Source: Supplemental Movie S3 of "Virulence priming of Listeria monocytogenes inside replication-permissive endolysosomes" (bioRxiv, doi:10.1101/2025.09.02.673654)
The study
The authors infect human epithelial cell lines with the bacterium Listeria monocytogenes and film them live. Inside host cells this bacterium can be free in the cytosol or enclosed in a membrane compartment (vacuole). Earlier work by the group described one such compartment, called the eSLAP, in LoVo and Caco-2 colon cells.

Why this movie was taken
It is part of a survey of other human cell lines. Here the host cells are LS174T (colon cancer), infected with wild-type Listeria expressing mCherry (orange) at 20 bacteria per cell. Actin is magenta. No vacuole membrane marker is shown. Gentamicin, an antibiotic used against bacteria outside the cells, is in the medium. Single panel, spinning disk confocal, 60x objective; each frame is a maximum projection of a z-stack (0.7 µm steps). The printed clock is time after infection, from 03h02m to 06h32m, in 31 frames (about 7 min apart, calculated). Scale bar 10 µm.

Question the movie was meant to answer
How do the number, grouping and position of the bacteria in these cells change over time, if at all?

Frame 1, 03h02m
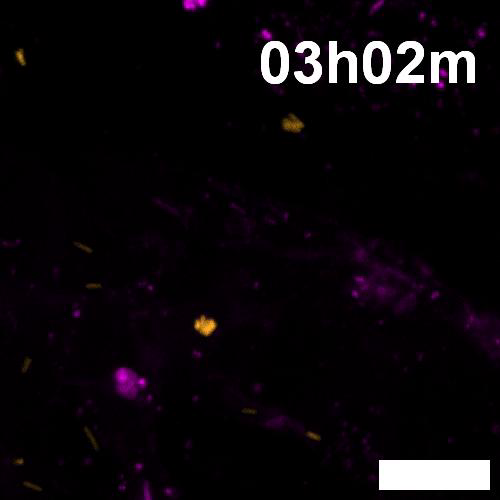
Listeria enters epithelial cells by binding surface receptors with its internalins, which drives actin-dependent uptake into a membrane vacuole. Classically, listeriolysin O and phospholipases then break that vacuole, and the freed bacteria divide in the cytosol, where ActA recruits host actin into clouds and later comet tails that push them through the cell and into neighbours. Some bacteria instead stay enclosed, as in the eSLAPs described in LoVo and Caco-2 cells, where they divide about as fast as in the cytosol (PMC7580998). Enclosed daughters should stay packed together, while cytosolic ones can disperse, so grouping is a clue here, though not proof without a membrane marker. Gentamicin should stop growth outside cells, so expansion would point to intracellular replication.

At three hours, the bacteria in these LS174T cells are already in two arrangements: eight scattered rods, single or perhaps just dividing, and tight groups. Two groups are about 2 µm across, with individual rods discernible within. At the upper left, a smaller object about 1.6 µm long carries roughly three to four times the mCherry signal of one scattered rod, so it is probably also a small group. The groups probably arose by division in a confined space, but joint uptake of several bacteria or an adherent clump could look the same. Host actin forms puncta and patches, probably at cell edges and protrusions, and no actin coat or tail is evident on any bacterium, so actin-based motility has not visibly begun. Many scattered rods are dim; some may be extracellular or dead.

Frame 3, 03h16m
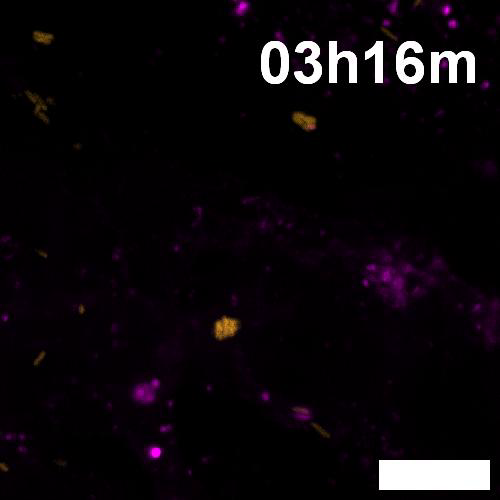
The clustered bacteria keep together while the scattered ones change places, so the two populations probably experience different confinement. Both original clusters remain compact, and the one in the cell interior spans slightly more, about 2.4 µm. That fits slow division in place, but rotation could do the same, and most of its shift is shared with nearby actin structures. The single rods are hard to match from one time to the next, so they have moved micrometres or left the imaged depth. With no actin tails evident, diffusion, cytoplasmic flow or drifting extracellular bacteria could explain this.

The small upper-left group also stays together and now shows several rods side by side, so it has probably turned flat to the view. A looser group of about four appears below it within seven minutes, too fast for division, so it likely entered view. Actin overlaps one cluster's edge and one rod, but projection cannot separate recruitment from superposition.

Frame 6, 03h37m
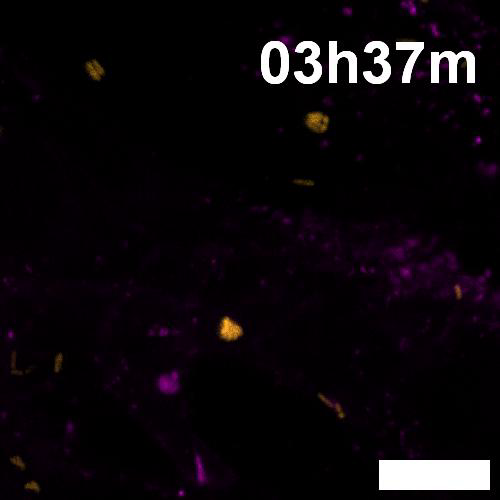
The enclosed-looking bacteria multiply while held together, even as they are turned and carried about, which fits replication inside a shared boundary. Since 03h02 the upper cluster's mCherry signal has risen by about half and its projected area from about 2.2 to 3.1 µm². The central cluster barely moves and now measures about 2.3 by 2.0 µm; its signal and area are about a fifth higher, so slow growth is likely there too, with rotation changing its outline. Depth and focus make these factors approximate, but growth in gentamicin favours bacteria inside cells.

The upper cluster goes from elongated to two-lobed to nearly round, without shedding any obvious rods, so rods are probably reorienting within it. The small upper-left group travels about 5 µm as a unit, mostly by 03h30, with no actin tail; transport of a vacuole or cell movement could do this.

The loose group of four is no longer recognisable by 03h23, consistent with weak confinement or leaving the imaged depth. Single rods keep moving; one below the upper cluster shifts about 2 µm per seven minutes. The earlier actin overlaps did not persist, favouring chance superposition or brief contact over stable coats.

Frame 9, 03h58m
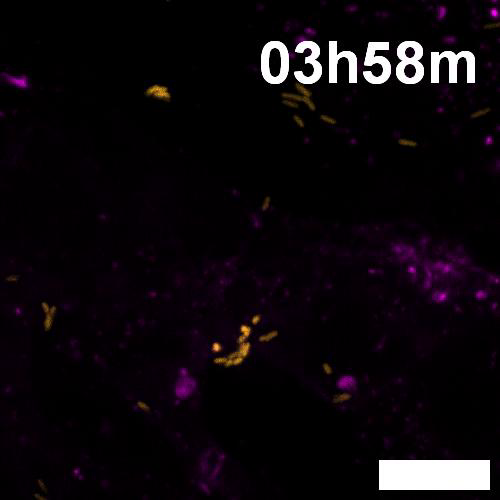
Both compact clusters lose their confinement within the same few minutes, most simply because a vacuole around each one opened. Until then their bacteria had kept multiplying: at 03h51 mCherry signal was about 1.8 times its 03h02 level in the upper cluster and 1.4 times in the central one. The upper cluster is still round at 03h51, yet by 03h58 it is replaced by at least six separate rods over about 5 µm, some perhaps hidden by the clock. The central cluster starts earlier, with rods jutting from its lower edge at 03h51, then unravels into an arc and loose rods, about 11 in all, roughly 6 µm across. Division cannot make this many rods in seven minutes, so they were already packed inside. Listeriolysin O and phospholipases could rupture a membrane this way, though without a membrane marker, an adherent clump coming apart remains possible. No actin tails are evident, so ActA-driven motility need not explain the spread.

The upper-left group stays together while moving about 3 µm in the last interval, so release is not universal. It too is growing: about four rods can be told apart by 03h51, some apparently pinched, and its signal rises by about half. The rod below the upper cluster probably divided: it looks pinched at 03h44, and two shorter rods lie nearby at 03h51.

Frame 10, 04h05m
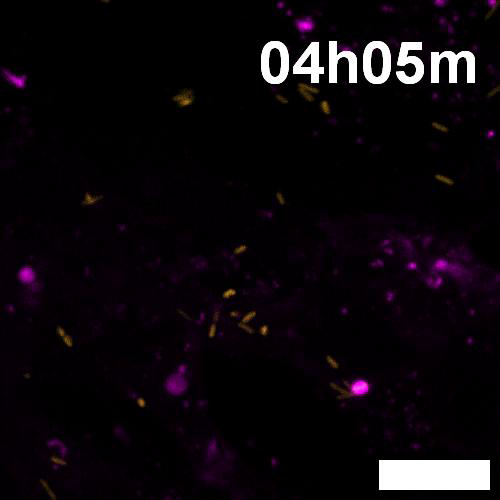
The bacteria freed from the central cluster now spread apart, so whatever held them together has gone for good. The arc still packed at 03h58 is now roughly eight separate rods over about 8 µm, one of them some 6 µm from the arc. That number was probably already present in the arc, so this is dispersal rather than growth. Their mixed orientations and the lack of clear comet tails favour diffusion and cytoplasmic flow. One rod has a faint streak in line with it that partly overlaps actin. It could be an early tail, but equally a dim second rod crossing actin.

The rods from the upper cluster also stay separate, with neither group reassembling. The upper-left group moves another 2 µm as a unit, though its outline is more ragged, so it may be loosening or turning. Lower right, two or three rods touch a rounded, brighter actin body, perhaps a bleb; one rod was already beside it, so recruitment by the bacteria is unproven.

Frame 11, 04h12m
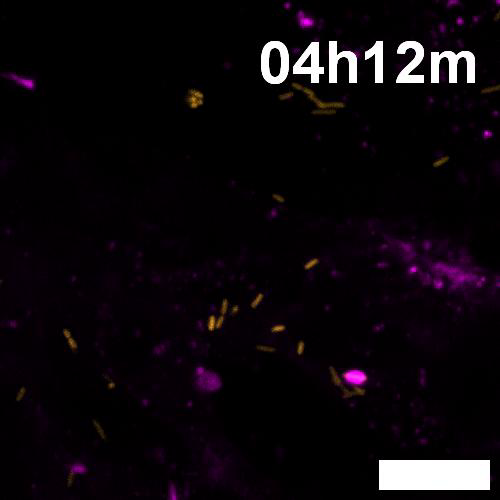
The freed bacteria keep dispersing, with still no sign of actin-based propulsion. The central group's roughly nine rods now span about 10 µm, up from 8. The count has hardly changed, so spreading outpaces division. No rod has a clear actin tail, and last interval's streak has no recognisable successor, which weakens it as an early tail. Diffusion and cytoplasmic flow remain the likely drivers.

In contrast, the upper-left group is now a tight rosette of about six or seven rods, 1.6 µm across, having moved about 1 µm. Its earlier raggedness was therefore probably turning, not loosening; its confinement persists. Only about four rods could be told apart in it at 03h51, so it is probably multiplying in place, although some rods may have been hidden behind others.

Rods from the upper cluster now lie end to end in a bent chain about 5 µm long. Growth cannot do this in seven minutes, so existing rods probably aligned, or movement during the z-stack smeared them. Several rods still flank the lower-right actin body, now oval, suggesting sustained contact but not an actin coat. At the left, a pinched pair stays joined, probably late in division.

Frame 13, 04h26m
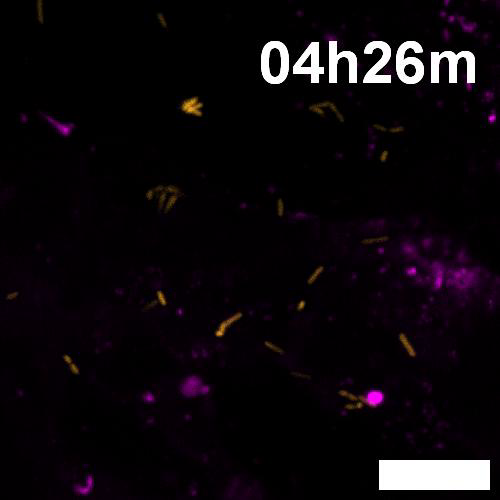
The freed bacteria mix further through the host cells without clear actin tails, so passive movement remains the simplest explanation. The central group's individual rods can no longer all be matched, and its count does not clearly rise. A few now lie end to end, perhaps chance contact or unseparated daughters. Above, the bent chain was still present at 04h19, which favours real end-to-end contact over smearing. By 04h26 about three rods form a shorter bend, with other rods nearby.

The upper-left group has meanwhile multiplied while confined: its mCherry signal is now about three times that at 03h02, a factor made approximate by tilt and depth. It still holds about the same position but opens from a rosette into a fan about 2 µm across, with rod ends protruding. Turning or early loosening could explain this. Below it, a dim fan of about five rods appears after 04h19, too fast for division, so it probably entered the imaged depth.

The left pair stays joined with a sharper constriction, consistent with late septation. Several rods remain beside the lower-right actin body as it rounds and moves about 2.6 µm, suggesting attachment or shared cell movement.

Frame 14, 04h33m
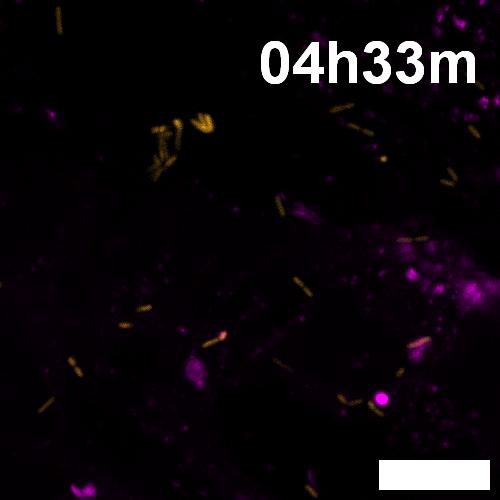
Host actin now coincides with two bacteria freed into the central region, possibly the first ActA-driven recruitment. One rod has actin at one end, and another, farther right, is overlapped along its length beside an actin patch not there at 04h26. Neither has a drawn-out comet tail, and earlier overlaps did not last, so superposition remains possible until these persist.

The upper-left group stays a compact fan of about 2 µm while moving nearly 2 µm, so its fanning at 04h26 did not lead to dispersal. The dim group below, if it is the same one, shifts almost 5 µm toward it and stretches into a loose array about 5.5 µm long, which suggests much weaker confinement.

The bent chain is gone, leaving separate rods and end-to-end pairs nearby, so its contacts were probably temporary. The left pair remains joined, and other rods look pinched, consistent with ongoing division. Around the lower-right actin body the rods spread apart, weakening the case for firm attachment.

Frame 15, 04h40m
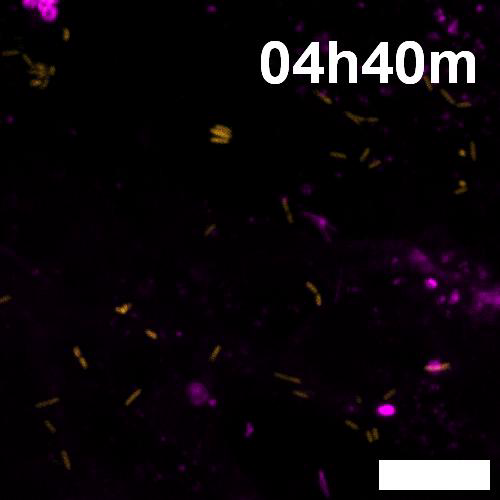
Host actin stays with one of the two candidate bacteria, making ActA-driven recruitment more plausible there. The right-hand central rod moves about 2.7 µm and the actin patch still overlaps it, though now on its other side and without a tail. Nearby actin bodies shift 1 to 2 µm the same way, so much of that movement may be shared cell motion. The other candidate has lost its actin cap, which was probably superposition. Farther up, another rod keeps faint actin at one end.

Division continues: the left pair is still joined, and a straight, pinched rod in the central region now bends at its middle, as daughters do when only lightly connected. Extra rods at the upper right and lower left appear too quickly for division alone, so some probably entered view.

The upper-left group remains compact, about 2 µm across with rods side by side, after moving another 2 µm. The loose array beside it is gone; a similar one appears 13 µm away alongside new actin bodies, possibly carried there or a different group.

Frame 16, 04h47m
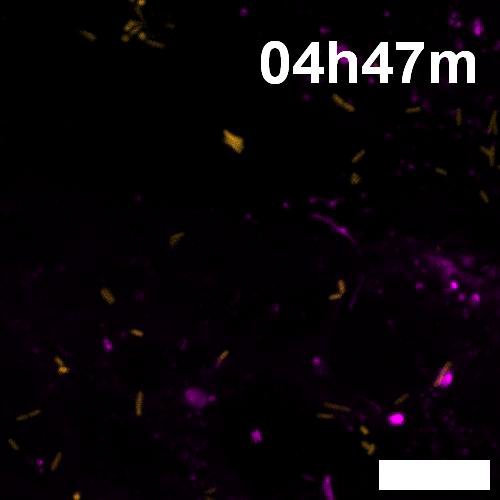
The bacteria keep redistributing through the host cells without clear actin tails. The right-hand central rod meets the host actin patch at a third time point, but it has swung to a steeper angle with the patch now at its lower flank. Rod and patch shift about 1 µm, as a nearby actin body does, so contact within a moving cell is likelier than propulsion, though ActA-driven recruitment remains possible. The rod farther up that had actin at one end is no longer there, while a punctum remains close by, which favours superposition. A rod in the lower middle now has faint actin trailing from one end, a new but unproven candidate.

Both pinched pairs, central and left, now bend sharply, as daughters joined by a narrow hinge would, suggesting late division. The total count does not clearly rise.

The upper-left group moves about 1.3 µm and turns into a tight wedge, so its confinement or adhesion persists. A loose array reappears about 10 µm from the last one, perhaps the same group drifting outside firm cell anchorage.

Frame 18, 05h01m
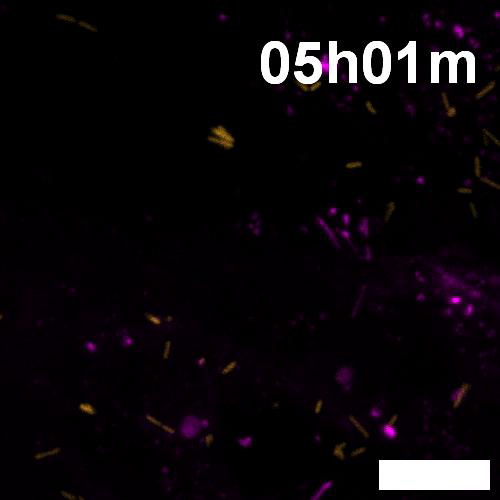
Division now completes in some cytosolic bacteria, and daughters drift apart. By 04h54 the hinged central pair is replaced by two short profiles about 2 µm apart, most simply separated daughters tilted out of plane. The thick, pinched rod at the upper right bends into a V by 04h54 and probably still does at 05h01. The total count does not clearly rise, because rods also enter and leave view.

The right-hand rod keeps its actin patch, now dimmer and along its flank. They shift about 2.5 µm together while the neighbouring actin body moves another way, which weakens shared cell motion and favours real association. A second rod nearby at 04h54 leaves its identity uncertain, and there is still no comet tail. The lower-middle rod has lost its faint actin, so that was probably superposition.

The upper-left group remains cohesive, going from wedge to parallel stack to slightly splayed bundle. The actin ridge at the cell edge fragments into rods and puncta without visible bacteria, suggesting host protrusion remodelling.

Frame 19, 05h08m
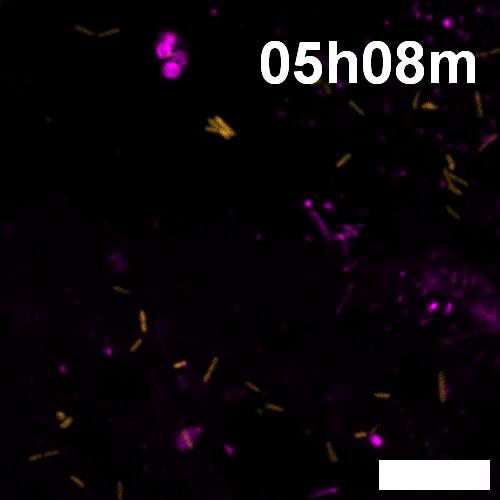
The host cells' actin shifts together by about 1.5 to 2 µm over much of the field, and many bacteria move with it, so much of their displacement this interval is passive carriage. The right-hand rod moves about 1.7 µm the same way and keeps only a weak actin patch along its flank. Last interval's evidence for real association gains little support, and there is still no comet tail.

The upper-left group does not follow that shift. It moves about 1 µm on its own course and splays at one end while its rods stay joined at the other, so cohesion persists. A cluster of bright, rounded actin bodies appears about 7 µm away without obvious bacteria; blebbing or a drifting cell fragment could explain it.

One lower-left rod now shows a clear gap at its middle, suggesting late division, and the paired rods at the top left bend into a V but stay adjacent. A rod overlying the rounded actin body, now lower left of centre, may be superposition.

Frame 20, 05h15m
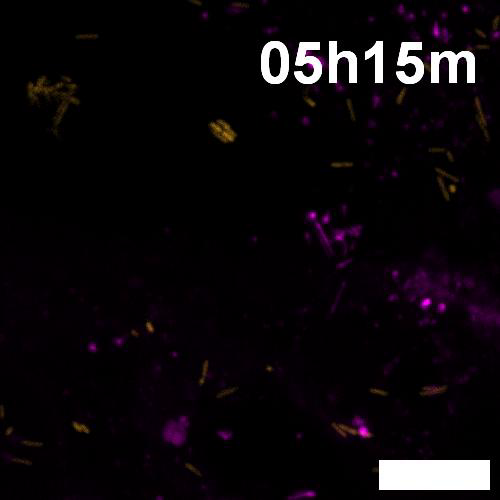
The remaining compact group stays cohesive even as its rods rearrange: the splayed end closes and they lie side by side in a bundle about 2.5 µm long, having moved only about 0.4 µm. A shared vacuole or adhesion between the bacteria could do this. By contrast, a loose array about 5 µm across, with too many rods to have arisen by division in seven minutes, appears about 15 µm away where host actin is scarcely detectable. It probably entered the imaged depth, perhaps drifting outside firm cell anchorage like the earlier arrays. The cluster of rounded actin bodies nearby has gone, fitting a drifting fragment.

The right-hand rod swings by about 70° and still overlaps faint actin, modestly supporting association, but without a comet tail. At the lower left, two rods lie apart where one had a central gap, probably separated daughters. The rounded actin body has lost its overlying rod, favouring superposition. Elsewhere rods shift and turn, with no clear rise in the number of cell-associated bacteria.

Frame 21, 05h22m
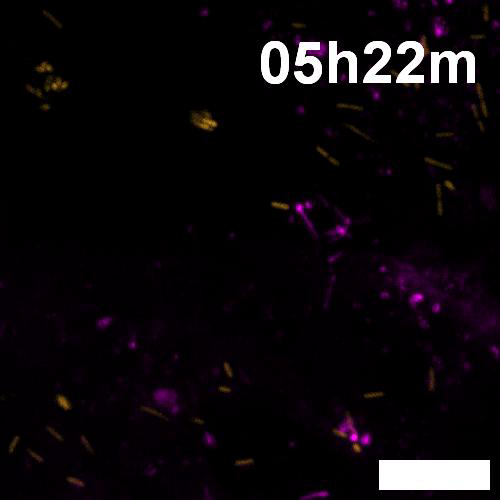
The enclosed-looking group again holds together: it moves about 1.9 µm in the same general direction as nearby host actin, which shifts about 1 to 1.3 µm. Part of its travel may therefore be carriage, while rods fanning slightly at one side suggest turning inside the group. The loose array beyond it breaks into three or four small clumps over about 4 µm, consistent with weaker adhesion, though rods now seen end-on could exaggerate this.

Division continues outside the group. One central rod, probably the horizontal one from 05h15, turns and now has a clear gap at its middle. The total count does not clearly rise.

Lower left, a bright side-by-side pair and the rounded actin body move about 3 µm in similar directions, suggesting shared cell motion. Lower right, three rods lie around several actin bodies, supporting continued contact but not an actin coat. The right-hand rod swings steeply and still overlaps only weak actin, much as at 05h15, so an association may persist but a strong coat does not; no comet tails are evident.

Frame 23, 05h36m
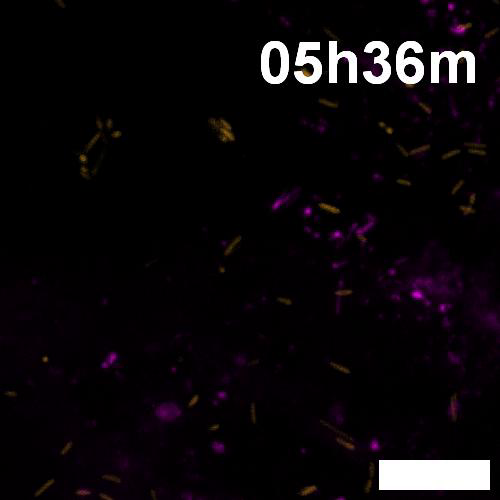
Host actin is again clearly aligned with at least one bacterium, so ActA-driven recruitment gains some support. The steep right-hand rod, which overlapped only weak actin at 05h22, has brighter actin along its length at both 05h29 and 05h36. They travel together for about 3 µm while the broad actin area above hardly shifts, though actin forms no comet tail. Actin also overlaps a rod near the lower-left edge at both times, but the match is less certain.

The compact group remains cohesive, moving about 1.7 µm by 05h29, then barely at all while its rods splay at one end. It no longer seems to be growing: its mCherry signal at 05h29 is no higher than an hour earlier, at 04h26, although stacked rods could hide an increase. The loose array is absent at 05h29; an open array of rods about 5.5 µm long appears nearby at 05h36, probably drifting through the imaged depth or a different group.

One upper-right rod probably divides, with two offset halves in its place at 05h29. At the lower right, actin bodies separate from the rods, arguing against firm attachment. The total count does not clearly rise.

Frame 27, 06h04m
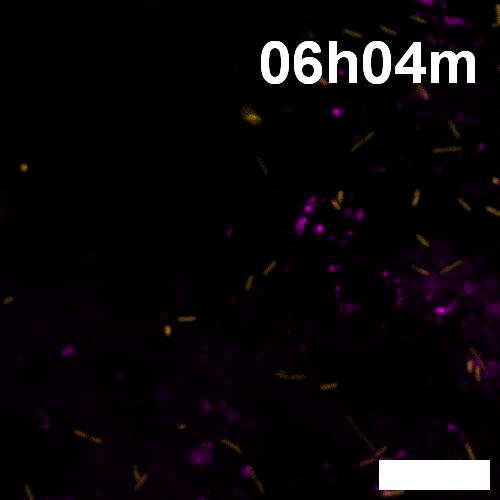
Division of dispersed bacteria continues: the central rod among the actin bodies becomes a pinched dumbbell by 05h57 and a V by 06h04, most simply daughters hinging apart. It ends only about 1 µm from where it was at 05h36, perhaps hemmed in by those structures. Around it, two actin strands break into puncta without visible bacteria, suggesting protrusion remodelling rather than bacterial tails. The total count does not clearly rise.

The steep right-hand rod still overlaps weak actin at 05h43, so their contact has outlasted many frames, but it cannot be matched with confidence afterwards. At the lower right, a curved actin strand about 2 µm long now leads to one end of a rod. This is the most tail-like candidate so far, but one time point cannot exclude a host protrusion. Below centre, another rod touches an actin body end-on.

The compact group stays together while turning from bundle to rounded mass, then dims and looks smaller from 05h57. Tilting or partly leaving the imaged depth could explain that, as no burst of rods appears beside it. The loose array shifts about 13 µm by 05h50 and then disappears, again suggesting drift without firm anchorage.

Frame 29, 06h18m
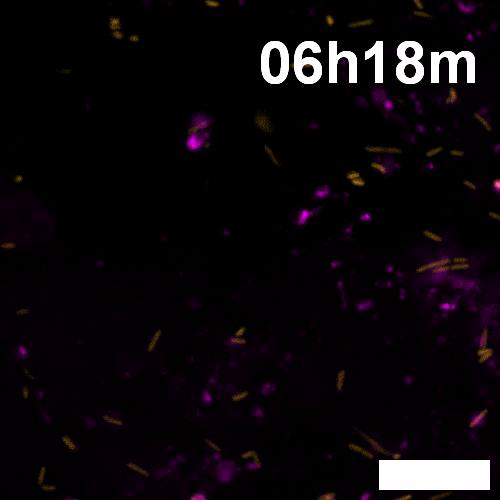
Division finishes in another dispersed bacterium, and host actin now associates more convincingly with two rods. The long rod at the upper right shows a central gap at 06h11, then two halves about 1 µm apart, so daughters have separated. The central V-shaped pair stays adjacent, swinging side by side as it moves about 2.5 µm.

The lower-right rod has lost its curved strand, weakening that as a comet tail, but actin lies along the rod at both 06h11 and 06h18. A rod at the right edge coincides with bright actin at both times too. ActA-driven recruitment is plausible; propulsion is not evident.

Four nearly parallel profiles replace two rods in the actin-rich region. Division, arrivals or movement during the z-stack could explain this. The total bacterial signal rises by about a third in these 14 minutes, faster than division allows, so some bacteria must have entered the imaged depth.

Actin bodies carrying bacterial signal appear at the upper left at 06h11; a similar body lies 14 µm away by 06h18, probably a drifting cell fragment. The compact group is not seen at 06h11, but at 06h18 a dim, blurred mass lies about 1 µm from its position at 06h04. It has probably left the imaged depth and begun to return, rather than opened, since no burst of rods appears there.

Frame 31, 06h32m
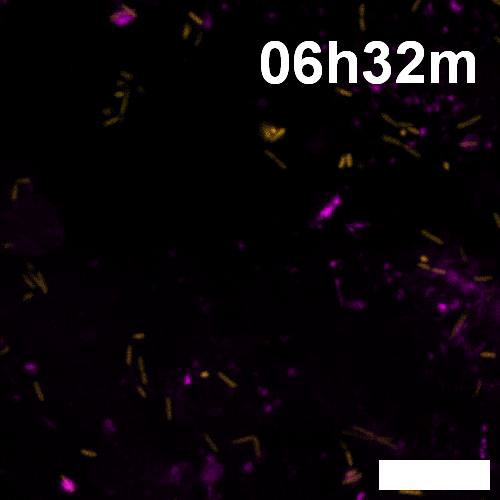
Listeria has multiplied and dispersed by the end of the movie. Eight scattered rods and three tight groups at 03h02 have become roughly 50 to 60 profiles, small changes that add up over the whole movie. The total mCherry signal has only about doubled, however, so much of the rise in countable bacteria is release from clusters rather than new growth. The latest increase, since 06h11, is too fast for division alone and includes arrivals in the imaged depth. Growth continues: a long rod at the upper right extends from about 3.1 to 3.7 µm and probably splits end to end. The V below centre stays joined with longer arms, though tilt could add to that.

The dim mass from 06h18 brightens by 06h25 into a rounded group about 2 µm across, with rods visible inside. It is probably the compact group back in the imaged depth, its confinement intact. The four parallel rods rearrange and separate, weakening division as their sole source. Loose arrays at the left again come and go.

Actin stays along the lower-right rod at 06h25, but by 06h32 the rod cannot be matched. Another rod at the upper right now overlaps actin. ActA-driven recruitment remains plausible, yet no sustained comet tail has appeared.

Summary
Listeria enters epithelial cells in a vacuole. Classically, listeriolysin O and phospholipases open it, and freed bacteria divide in the cytosol and recruit actin through ActA. In LoVo and Caco-2 cells some bacteria instead replicate for hours in eSLAPs, which eventually break open (PMC7580998). This movie fits that second course. At 03h02 there were three tight groups and eight scattered rods. The groups grew while staying compact: by 03h51 mCherry signal was about 1.8 times its starting level in the upper cluster and 1.4 times in the central one. From 03h51 to 03h58 both of these came apart within minutes, too fast for division, most simply because vacuoles ruptured. By 04h05 the central cluster's rods spread over about 8 µm, and they then mixed with the others.

Dispersed rods kept dividing, pinching, hinging and separating (about 04h54, 06h18), and roughly 50 to 60 profiles were present at 06h32. The third group roughly tripled its signal by 04h26, then levelled off and stayed compact; it left the imaged depth around 06h11 and is probably the mass seen at 06h32. Much movement looked passive: bacteria shifted with host actin at 05h08, and loose arrays came and went where actin is scarcely detectable, perhaps outside cells. Actin accompanied a few rods, one probably from 04h33 to 05h43, but no sustained comet tail appeared.

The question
Grouping clearly changes from clustered to mostly dispersed (compare 03h02, 03h58 and 04h05), with one group probably exempt (04h47, 05h22, 06h32). Position changes too: rods end up spread through most of the field, especially at the upper and lower right, where few or none were seen at 03h02.

Number rises by two routes. Replication shows first inside the compact groups and later as visible divisions of dispersed rods. Release then made hidden rods countable: separate objects increased four- to five-fold, while total mCherry signal only about doubled. The exact growth is uncertain, because bacteria entered and left view and stacked rods are undercounted in a projection. Without a membrane marker, or clear cell outlines, the frames cannot prove that clusters were vacuolar, that dispersed rods were cytosolic, or that every group was intracellular, though growth in gentamicin favours an intracellular site for the groups.

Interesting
1. Both clusters, about 20 µm apart, opened almost together. A shared trigger or similar vacuole age could explain this, but with two events coincidence is quite possible. In LoVo cells filmed in the same study (Movie S7), two compact clusters also opened within minutes of each other, with a surge of galectin-3. The dispersal here is certain; rupture is likely. Galectin-3 or a membrane marker in LS174T would test it, alongside listeriolysin O and phospholipase mutants.

2. The persistent group grew, then stalled: about threefold by 04h26, with no clear rise over the next hour, while dispersed rods divided. It could be a vacuole that reached a limit, or bacteria that stopped growing; stacked rods and drifting focus could also hide growth. A clump arrested by gentamicin from the start fits poorly. Confidence is moderate, since its identity is interrupted at 06h11. LAMP1, a membrane dye, inside/outside staining and a growth reporter would distinguish these.

3. Dispersed bacteria showed no sustained comet tails more than two hours after the clusters opened, and usually only one to four of the 20 to 40 separate bacteria overlapped actin clearly. ActA may be weakly active in these cells, or tails may be brief or too dim; seven-minute sampling and projection could miss them. The absence of obvious tails is well supported, the cause is not. Filming every few seconds with an ActA reporter, an *actA* mutant and a tail-permissive cell line would help.

